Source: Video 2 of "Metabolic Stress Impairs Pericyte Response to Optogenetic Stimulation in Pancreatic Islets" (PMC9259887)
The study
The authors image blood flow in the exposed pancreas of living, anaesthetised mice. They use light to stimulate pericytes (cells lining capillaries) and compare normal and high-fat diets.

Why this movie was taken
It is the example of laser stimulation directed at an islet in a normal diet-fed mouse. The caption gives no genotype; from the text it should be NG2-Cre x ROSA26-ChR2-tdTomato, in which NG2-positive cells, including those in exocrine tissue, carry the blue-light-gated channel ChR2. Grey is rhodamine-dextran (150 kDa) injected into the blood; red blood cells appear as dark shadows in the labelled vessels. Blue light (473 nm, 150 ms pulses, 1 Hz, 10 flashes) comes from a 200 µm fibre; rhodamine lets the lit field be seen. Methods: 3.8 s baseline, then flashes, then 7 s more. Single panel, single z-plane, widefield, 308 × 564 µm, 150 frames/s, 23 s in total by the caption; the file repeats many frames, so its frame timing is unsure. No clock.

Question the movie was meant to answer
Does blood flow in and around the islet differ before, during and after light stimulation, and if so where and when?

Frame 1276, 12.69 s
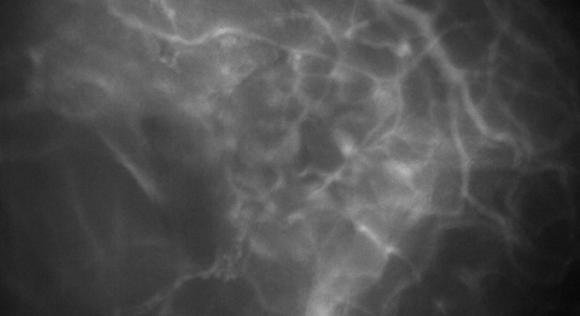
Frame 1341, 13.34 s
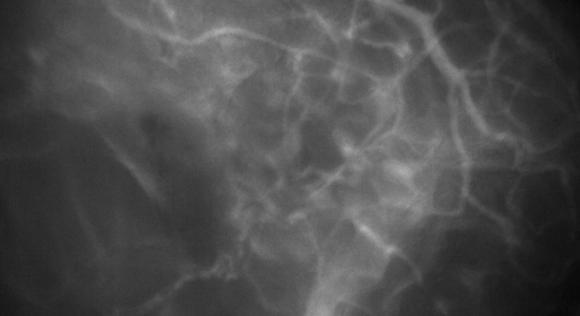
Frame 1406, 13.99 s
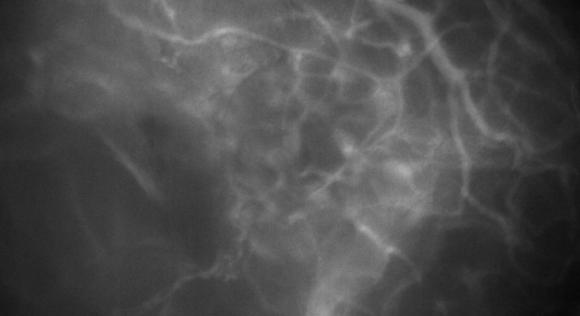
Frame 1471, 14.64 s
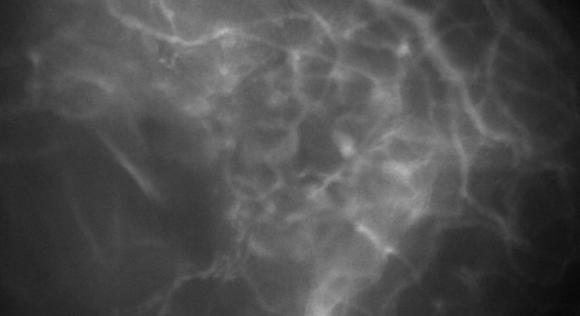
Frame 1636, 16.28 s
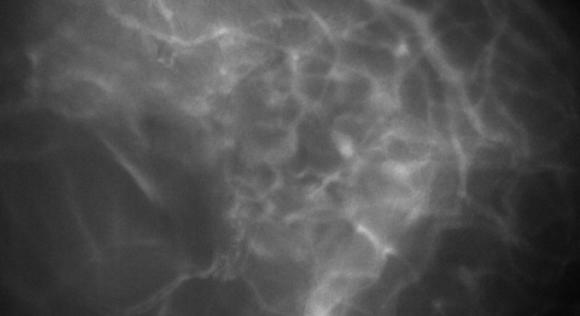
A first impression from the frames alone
Red cells run backward in one islet capillary before forward flow resumes. The notes track cells moving backward from about 14.7 s, at about 50 µm/s at first, over some 60 µm, then turning near 15.9 s and going forward. The distance far exceeds the tissue's few-µm rocking, so it is true flow reversal. It begins about 0.4 s before the border vessel restarts, making it the earliest sign of recovery seen. Inference: pressure recovers first at this capillary's normally downstream end, so the islet is briefly fed from its exocrine side. If so, which neighbour relaxes first sets the local direction of flow, and with it which endocrine cells lie upstream of which.

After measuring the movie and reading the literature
Islet capillary flow reverses as vessels recover
After light is used to slow blood flow through a mouse pancreatic islet, red cells in one capillary stop, run backward for about one second over about 29 µm, then turn round again as flow returns; two capillaries in another islet also flip direction, though there it starts during the light.

What cannot be tested comes first: no movie without the light-gated channel is available, and the wiring and pressures cannot be seen, so the cause is inferred.

Light pulses that excite NG2-positive mural cells nearly stop flow in and around this islet. As flow returns, one capillary at the islet margin first runs the wrong way. After removing tissue rocking, I mapped moving structure and traced it beside the base of the dark clump. Dark cells creep forward, halt about frames 1430-1475, go backward until about 1597, and then accelerate forward. Three cells make the same arch in step. Tracking gives a peak of 48 µm/s and a backward distance of about 29 µm, half the 60 µm first claimed. A second method gives -47, -27 and -13 µm/s, then +27 to +67. Time-shuffled data give no such path, though lines shifted to one side were not a clean control. The slow forward creep is poorly measured by correlation. Of 12 paths drawn, only this one clearly reversed.

A peri-islet capillary that never stopped speeds up from 46 to 139 µm/s between frames 1400 and 1490; islet capillaries carry cells again at about 1650-1665. The reversal is therefore early but not the earliest sign of recovery. Its lead over the border vessel cannot be timed, because that vessel held no visible cells.

In Video 3, two of four measured capillaries in another normal-diet islet flip and flip back, and this survives local re-registration. There the flips start during the flashes, which speaks against recovery alone as the cause. In unstimulated Video 1, 2 of 124 blocks changed direction, in a coarse test.

The best reading is a cross-link between two feeding regions whose pressures change at different times, briefly filled from its exocrine end. Arteriolar muscle also carries the channel, so pericytes need not be responsible, and one vessel slowed before the first flash.

The paper plots speed and diameter, not direction, in Figures 3 and S3. The nearest opened work describes bidirectional islet-exocrine flow; the 2020 study behind it could not be opened. Reversal in a cross-link is ordinary network physics. What seems new is seeing it in native islets around light stimulation, in three capillaries of two islets. Whether endocrine cells are affected is speculation.

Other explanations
1. Forward flow sampled too slowly (4%): streaks pass continuously through zero speed, at most about 2 µm per sample against about 10 µm between cells. Fast baseline direction in this capillary is unreadable; 'forward' rests on 700-750 and 1602-1650.
2. Rocking, focus or registration (3%): backward phase lasts about 120 frames, longer than a 70-frame breath; other vessels in the same data move differently. The plateau at 1553-1573 may be partly breathing.
3. Overlapping vessel (10%, only right of about x=390): the middle 30 µm is one continuous lumen.
4. Spontaneous vasomotion, not light (20%): the bottom-left vessel began slowing at about 170-300, before the first flash at 377. The needed ChR2-negative movie cannot be tested.
5. Arteriole-led rather than pericyte-led recovery (about 50%, not separable): NG2 marks smooth muscle too, and the authors do not exclude it.
6. Tissue squeezing (5%): unlikely for 29 µm over 1.2 s.

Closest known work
Nearest opened: PMC10378168 (passages), which cites Dybala 2020 for bidirectional islet-exocrine flow from single-cell recordings in 391 islets. Same: exocrine vessels can feed islets. Left as new: one capillary changing direction within seconds around light stimulation.
PMC8142941 (passages): review; direction is heterogeneous between vessels; no reversal over time in passages read.
PMC7201096 (word search): light-driven pericyte contraction lowers brain flow; no reversed flow found.
PMC9547063 (abstract only): pericyte loss, flow steal and stalls; not opened.
Dybala 2020 (PMC7306120) could not be opened and could contain reversals. That capillary cross-links can reverse is established knowledge, from memory.

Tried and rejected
Kymographs along the bright stem and the branch directly under the clump gave no reversal. Rightward courses I and J are less continuous than H. V shapes in Video 3 vessel e look like a side inlet, not reversal. A hint of backward flow near frame 510 in H is too fast to trust. Video 3 high-diet vessel m was suggestive but not quantified. Connectivity, diameter and pressure could not be tested in one widefield plane.

